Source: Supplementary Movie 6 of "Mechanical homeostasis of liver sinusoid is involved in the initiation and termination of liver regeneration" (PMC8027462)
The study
The authors examine the structure and blood flow of liver sinusoids, the capillaries of the hepatic lobule, in rodents after two-thirds partial hepatectomy (PH), and ask how these relate to regrowth of the liver.

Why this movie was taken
It is one of three films used to measure blood flow velocity (movie 4, normal liver; movie 5, one day after PH; this one, three days after PH). The liver surface of an animal under isoflurane anaesthesia was exposed on thin glass and filmed at 488 nm with a high-speed EM-CCD camera. Erythrocytes were tracked and their moving distance measured over ten frames. Single greyscale panel; no marker or dye is stated. Whether the animal is a rat or a mouse is not stated for this movie. Scale bar 30 µm. The printed clock runs from 0:00:00 to 0:05:53, but the paper gives 0.04 s between images, so the clock may not show real time.

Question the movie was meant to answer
How do erythrocytes move through the sinusoids three days after PH, and how fast, compared with the other two conditions?

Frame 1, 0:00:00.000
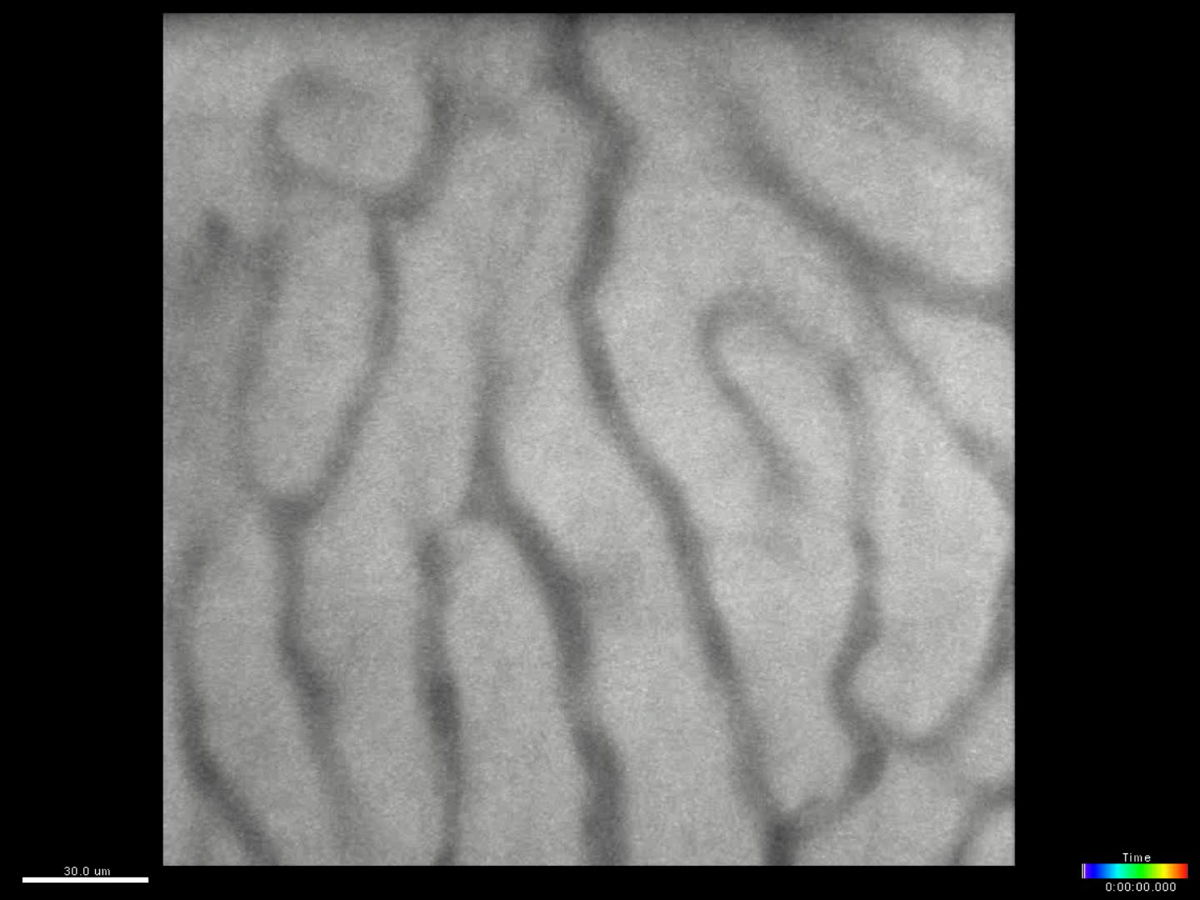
The liver surface is threaded by sinusoids, the lobule's capillaries, which carry mixed portal and arterial blood between plates of hepatocytes toward the central vein. Their thin, fenestrated endothelium lets plasma reach the hepatocytes while red cells stay in the lumen. The contrast is probably haemoglobin absorbing 488 nm light, so the dark channels mark columns of erythrocytes against paler parenchyma.

Three days after two-thirds hepatectomy, the remnant still receives most of the portal inflow through far fewer sinusoids; in rats, flow per liver mass stays raised to 72 h (PMC519024). In rodents, hepatocytes have by then been through their main wave of division, and endothelial proliferation peaks at about day 3 to 4 (PMC8347197). Tracking erythrocytes will test how fast blood moves through this remodelling bed.

Here the sinusoids are filled with blood and form a branching network, mostly running roughly parallel, with cross-connections and loops. Most measure about 7–11 µm across, including some blur, close to red-cell size, so cells probably pass in single or overlapping file. Hepatocyte tissue some 20–40 µm wide separates them, perhaps more than one cell thick, though cell borders are not visible. Darker stretches suggest denser red-cell packing or a deeper lumen, and the vessel that fades out probably dives below focus. One still frame cannot give flow direction or speed.

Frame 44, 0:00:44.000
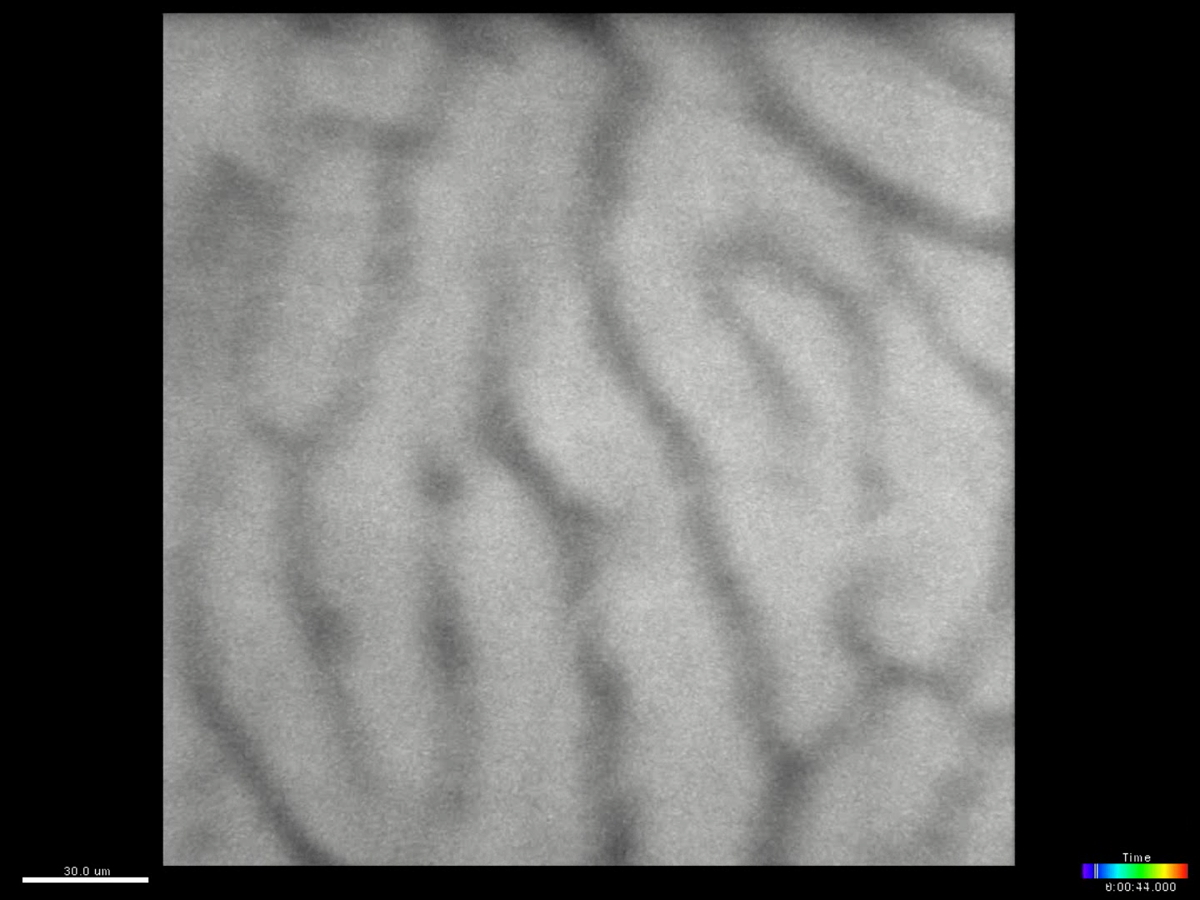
Red cells stream steadily through the sinusoids while the liver beneath them drifts, then lurches as a single block. During the slow drift, pale gaps and denser clusters advance image by image along each lumen. In the long sinusoid beside the hairpin loop, and in the loop's far limb, they move about 8–9 µm per image, roughly 0.2 mm/s at 0.04 s each. In the limb of the central fork nearer that long sinusoid, they run toward the fork, and in the fork's stem they run away from it, so this limb feeds the fork.

The network then shifts back sideways by roughly 14 µm just before this frame and blurs. Hepatocyte plates and branch points keep their arrangement, so this is probably a breath transmitted from the diaphragm, not vessels constricting or remodelling. At 0.04 s per image the interval is under 2 s, a plausible breathing rhythm and far too short for regrowth.

One very dark stretch, in the sinusoid beside the central fork, travels with the tissue at a fixed distance from that fork. This favours a locally deeper or wider lumen over a passing cluster of erythrocytes. The sharp fading below the fork coincides with defocus, so it does not show that flow stopped. Tissue motion must be subtracted from any measured track.

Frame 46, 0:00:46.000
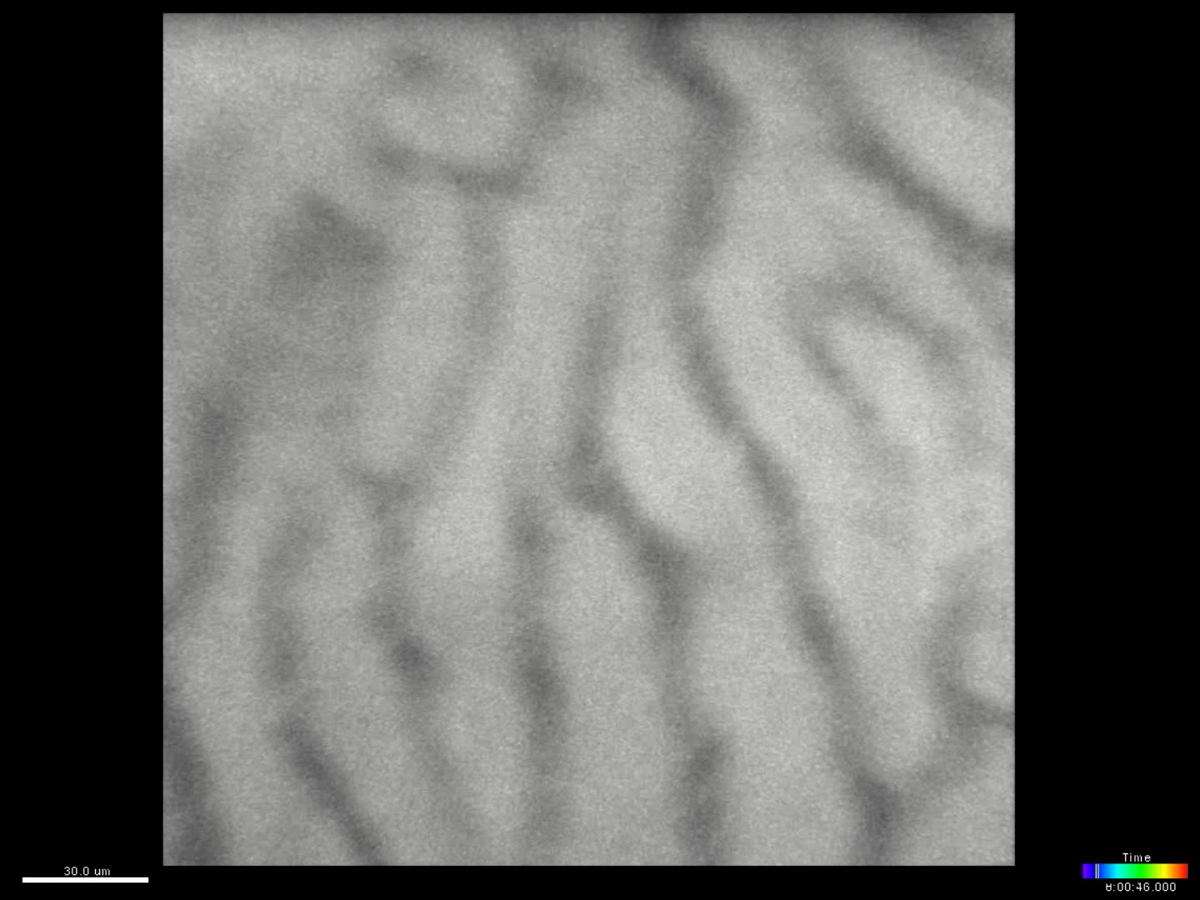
The liver surface keeps sliding as one block: hepatocyte plates and sinusoid branch points move together by about 22–24 µm over two images, roughly 0.3 mm/s if 0.04 s separates them. This still fits a breath. The large dark stretch beside the central fork holds its place in the tissue, again favouring a fixed lumen feature. The hairpin loop's far limb fades, probably as the surface tilts out of focus.

Against this moving background, the sinusoid below the fork still seems to carry blood. Its pale gap fills, then the vessel pales and narrows again, with a dark column starting about 10 µm farther from the fork than before. Neighbouring branch points do not separate this way, so erythrocyte clusters and plasma gaps are probably passing through an open lumen, which weakens my earlier defocus explanation. The column's retreat need not mean flow away from the fork: blood in this limb was running toward the fork before the breath, and a new pale gap arriving ahead of the next cluster would look the same. Blur is too strong here to follow single gaps, so I would not assign a speed to this moment.

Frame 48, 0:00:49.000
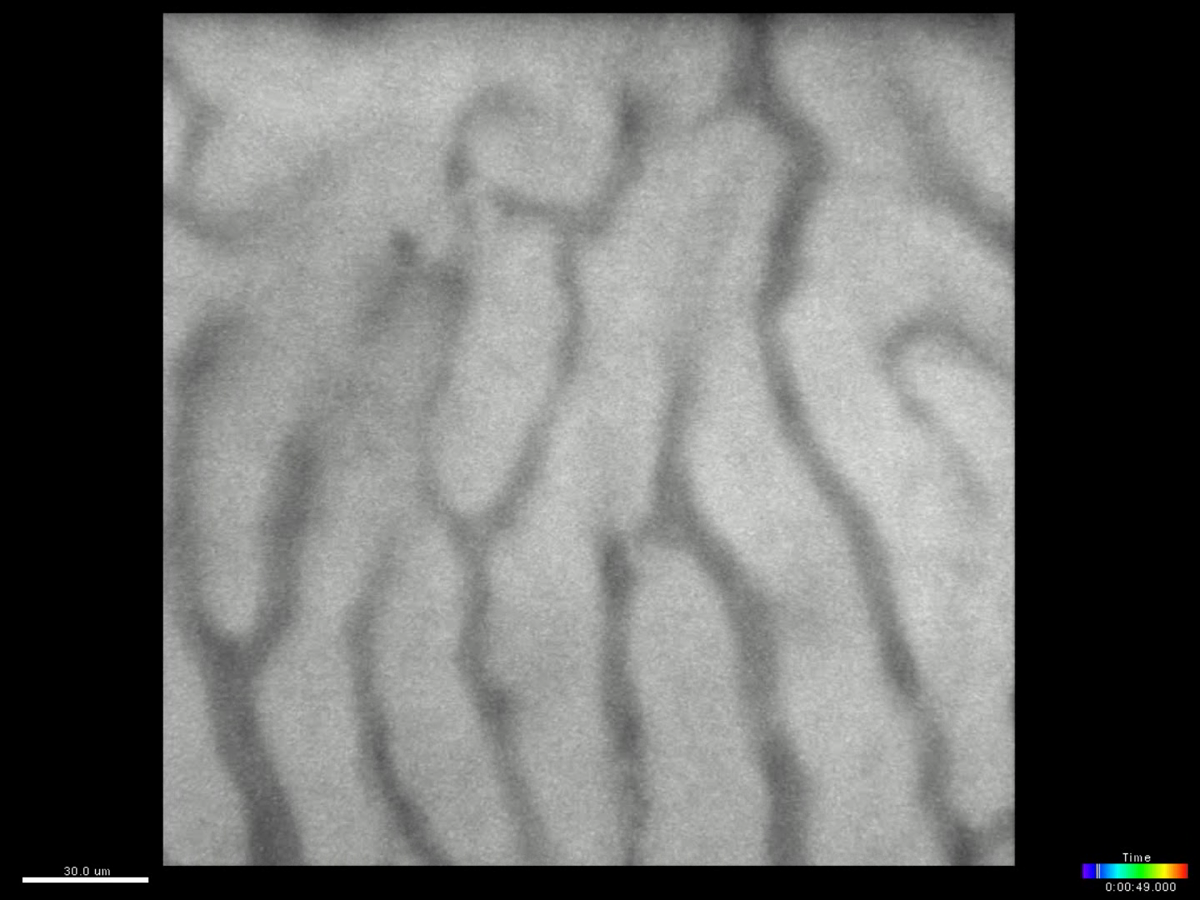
The liver nears the far end of its excursion. Hepatocyte plates and branch points slide together by a further 22 µm or so, making about 60 µm since the stroke began, but the motion slows to about half its peak rate and the sinusoid walls sharpen, as expected where a breath turns. This exposes more of the bed. A sinusoid along the near side of an elongated hepatocyte island, hardly visible before, now completes a loop around it, and two sinusoids at the edge join a trunk about 11 µm wide. These vessels moved into focus or into view; they did not form. The trunk lies on the side from which blood was arriving in neighbouring sinusoids, so a supplying vessel that divides is more likely than a draining one, though its own flow is not measured here.

Below the central fork, the pale gap fills and the dark column starts nearer the fork again. Blood running toward the fork would do this, but filling coincides with refocusing, so defocus explains it as well. The dark stretches in the neighbouring sinusoid stay fixed to the tissue.

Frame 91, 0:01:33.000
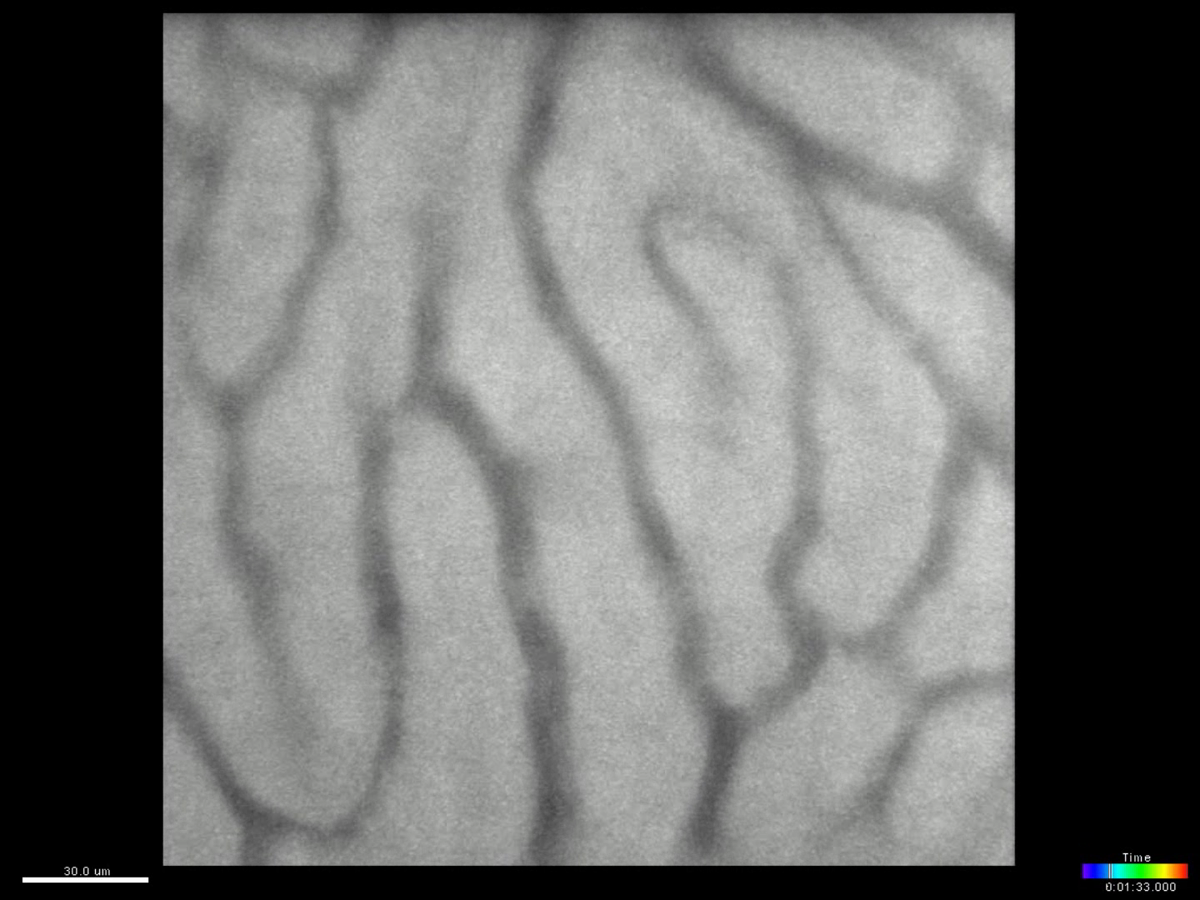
The breath reverses and the liver comes nearly to rest, so blood flow inside its sinusoids can be told from tissue motion. Hepatocyte plates and branch points slid back together by some 60 µm, nearly all in the first 14 images (about 0.6 s at 0.04 s each), then shifted only a few micrometres at a time, probably an end-expiratory pause.

During this pause the walls stay fairly sharp, and erythrocyte clusters and plasma gaps travel along open vessels. They run toward the central fork in the limb below it, at about 0.3 mm/s, and on up the fork's stem. In the long sinusoid across the next hepatocyte plate they move at about 0.2 mm/s. The far part of the fork's other limb is much slower, about 0.08 mm/s, although its blood also moves toward the fork. The dark step in that limb stays fixed to its tissue, as expected of a deeper or wider lumen.

The newly exposed bed is a continuous mesh. A trunk divides at a Y-shaped junction, sending blood both into the long sinusoid and through a cross-link into the hairpin's far limb. Neighbouring sinusoids thus run in the same direction but at different speeds, probably because resistance differs along each route.

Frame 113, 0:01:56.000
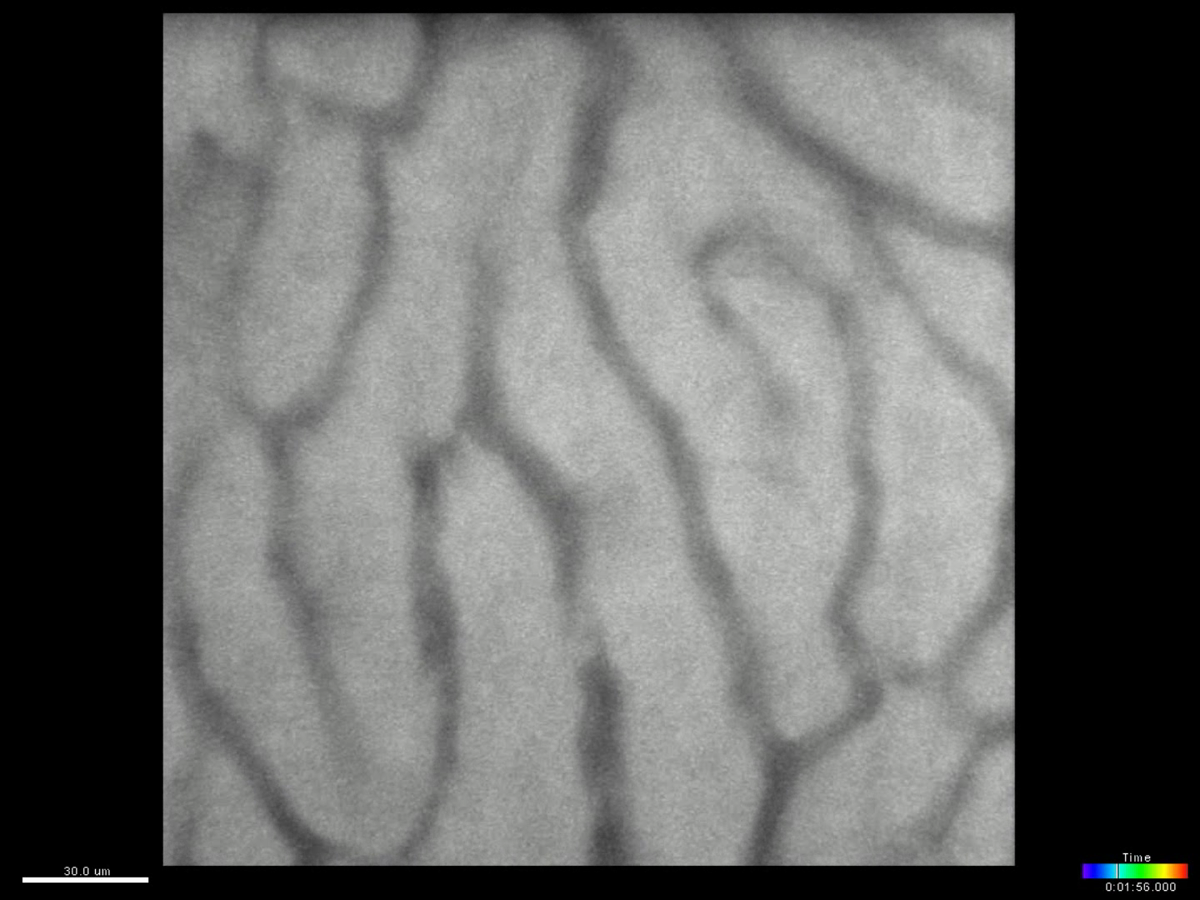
A large red-cell-poor gap is travelling through one limb of the central fork, with a dense erythrocyte column close behind it. The lumen was continuous seven images earlier (about 0.28 s at 0.04 s each). The gap then entered from the far part of the limb and moved about 40 µm toward the fork in the last three images, near 0.3 mm/s, and now spans several micrometres where the vessel is slender. The next sinusoid stays sharp and filled, so defocus is a poor explanation; a plasma gap or a leukocyte, which absorbs little at 488 nm, is more likely. Because the gap keeps pace with the red cells around it, nothing is blocking this vessel.

A fainter step lies at the same tissue position even when the lumen is full: red cells leave a wider, darker stretch and enter a paler waist. This suggests a local narrowing there, perhaps where a Kupffer cell or endothelial cell body protrudes, though neither is visible.

In the other limb, a dark patch near the fork waxes and wanes, probably as erythrocyte clusters arrive and leave. Meanwhile the tissue drifts about 15 µm as one block.

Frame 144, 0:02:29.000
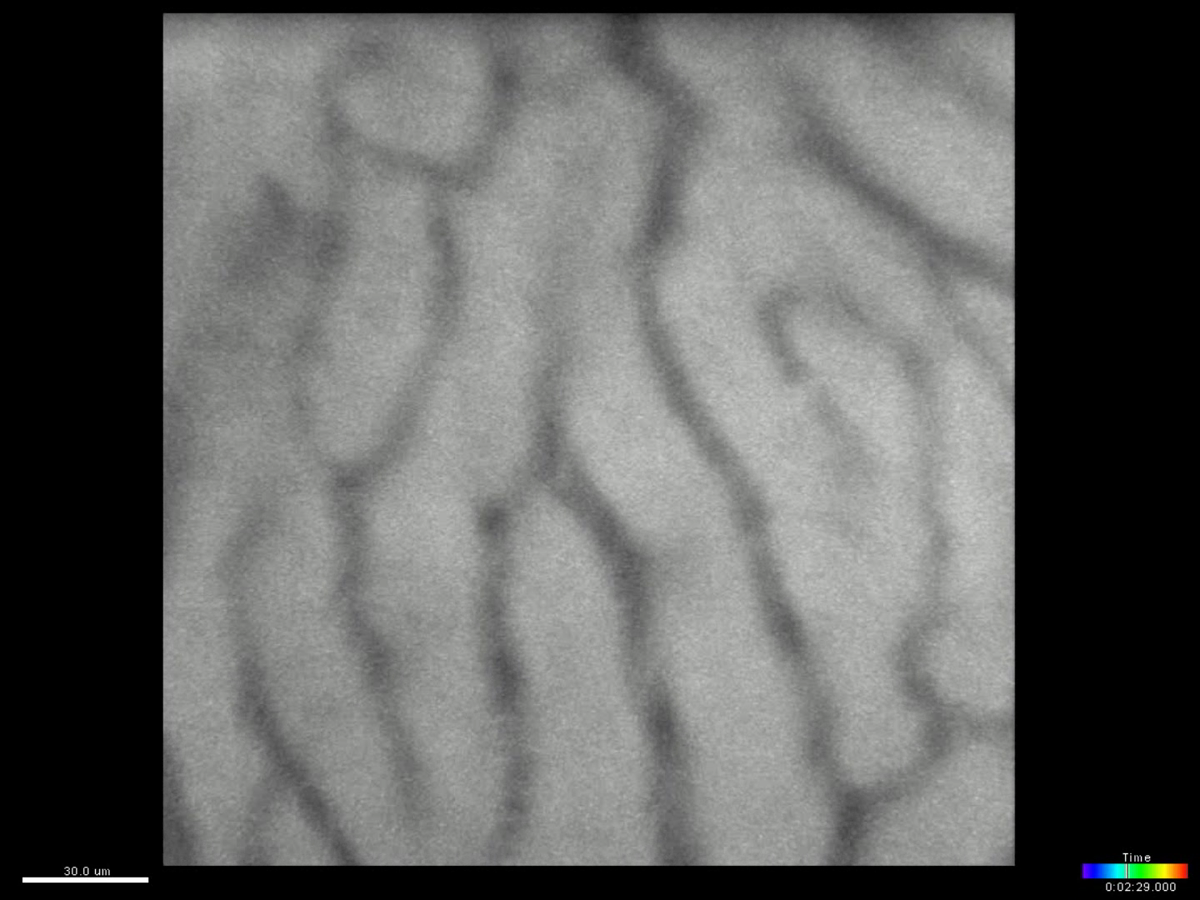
The gap sweeps out of the limb of the central fork and red cells follow at once, so that sinusoid is open and perfused. Over nine images the gap travels about 95 µm from the far limb to the fork, some 0.26 mm/s at 0.04 s each, then runs on into the stem, which empties and refills in turn. It neither stops nor slows visibly at the waist. That fits plasma or a freely carried leukocyte, and argues against one squeezing past or stuck. The dense column still begins at nearly the same distance from the fork, with the waist just before it even when the lumen is full, which supports a fixed local narrowing. The waist pales again at the end, but the tissue is softening in focus then.

The short link between the fork and its other limb does not fill in step with the stem. In that limb, the patch near the branch fades and returns while the fork stays visible, probably as erythrocyte clusters pass. The long sinusoid beside the feeding limb, earlier evenly filled, carries paler gaps too, at about 0.24 mm/s, so red-cell content varies along its flow.

The liver meanwhile drifts about 20 µm as one block.

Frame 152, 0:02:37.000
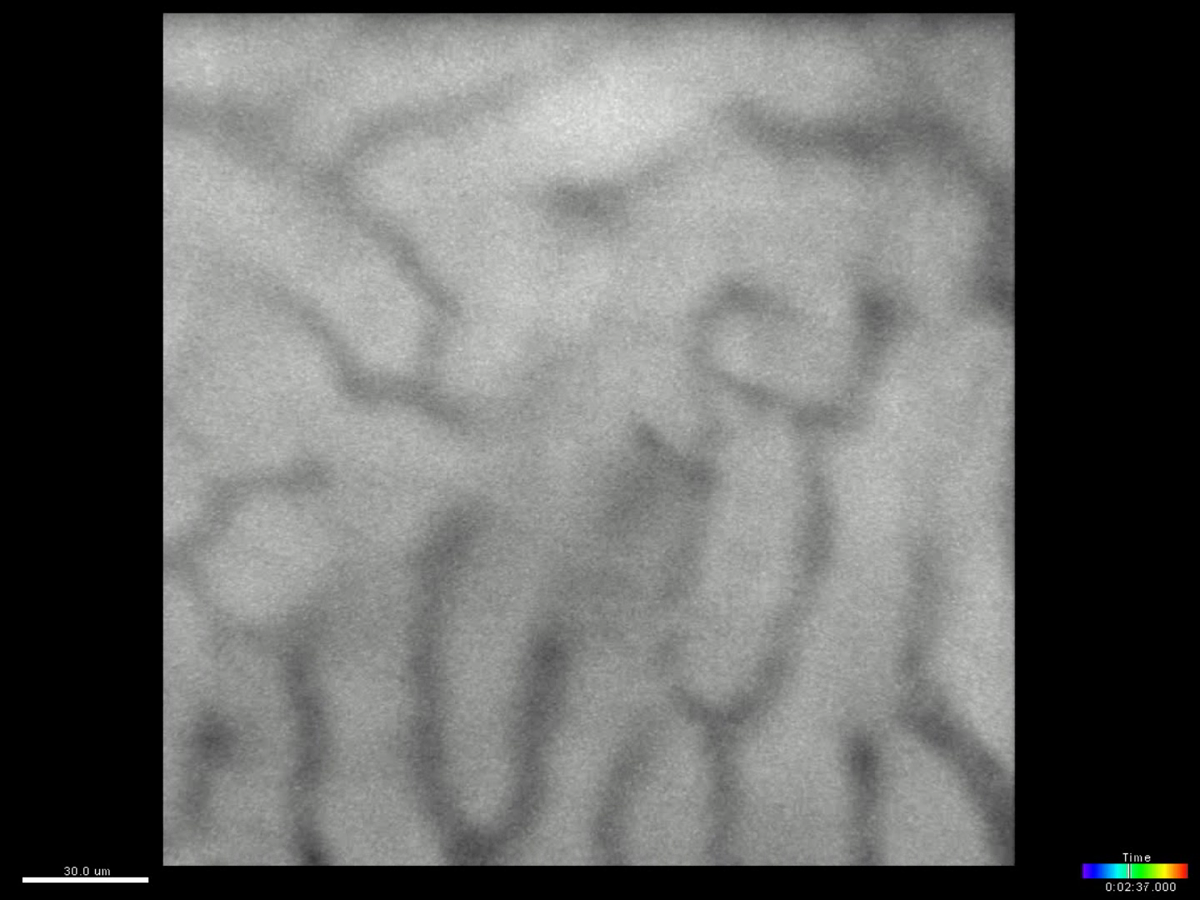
The liver makes another large, probably respiratory, excursion, which supports reading the preceding quiet phase as an end-expiratory pause. The central fork, the ring-shaped sinusoid and the hepatocyte island below it all travel about 105 µm together, keeping their spacing. The surface starts slowly, blurs while moving fastest, and slows and refocuses at the end. At 0.04 s per image that averages about 0.3 mm/s, as fast as red cells here and in normal rat sinusoids (about 0.4 mm/s, PMC1550823), so uncorrected tracks would be badly wrong. The gap since the last such excursion, about 4 s, would suit slow breathing under deep anaesthesia.

The motion brings in neighbouring sinusoids: a hairpin around an elongated hepatocyte plate, and thinner, winding vessels that join. This stretch is less parallel, perhaps a different zone of the lobule, since periportal sinusoids are known to be more tortuous. An isolated dark patch is probably a vessel segment rising into focus.

The dark patch beside the fork keeps its place in the tissue. Red cells cannot be followed during this stroke because the walls blur.

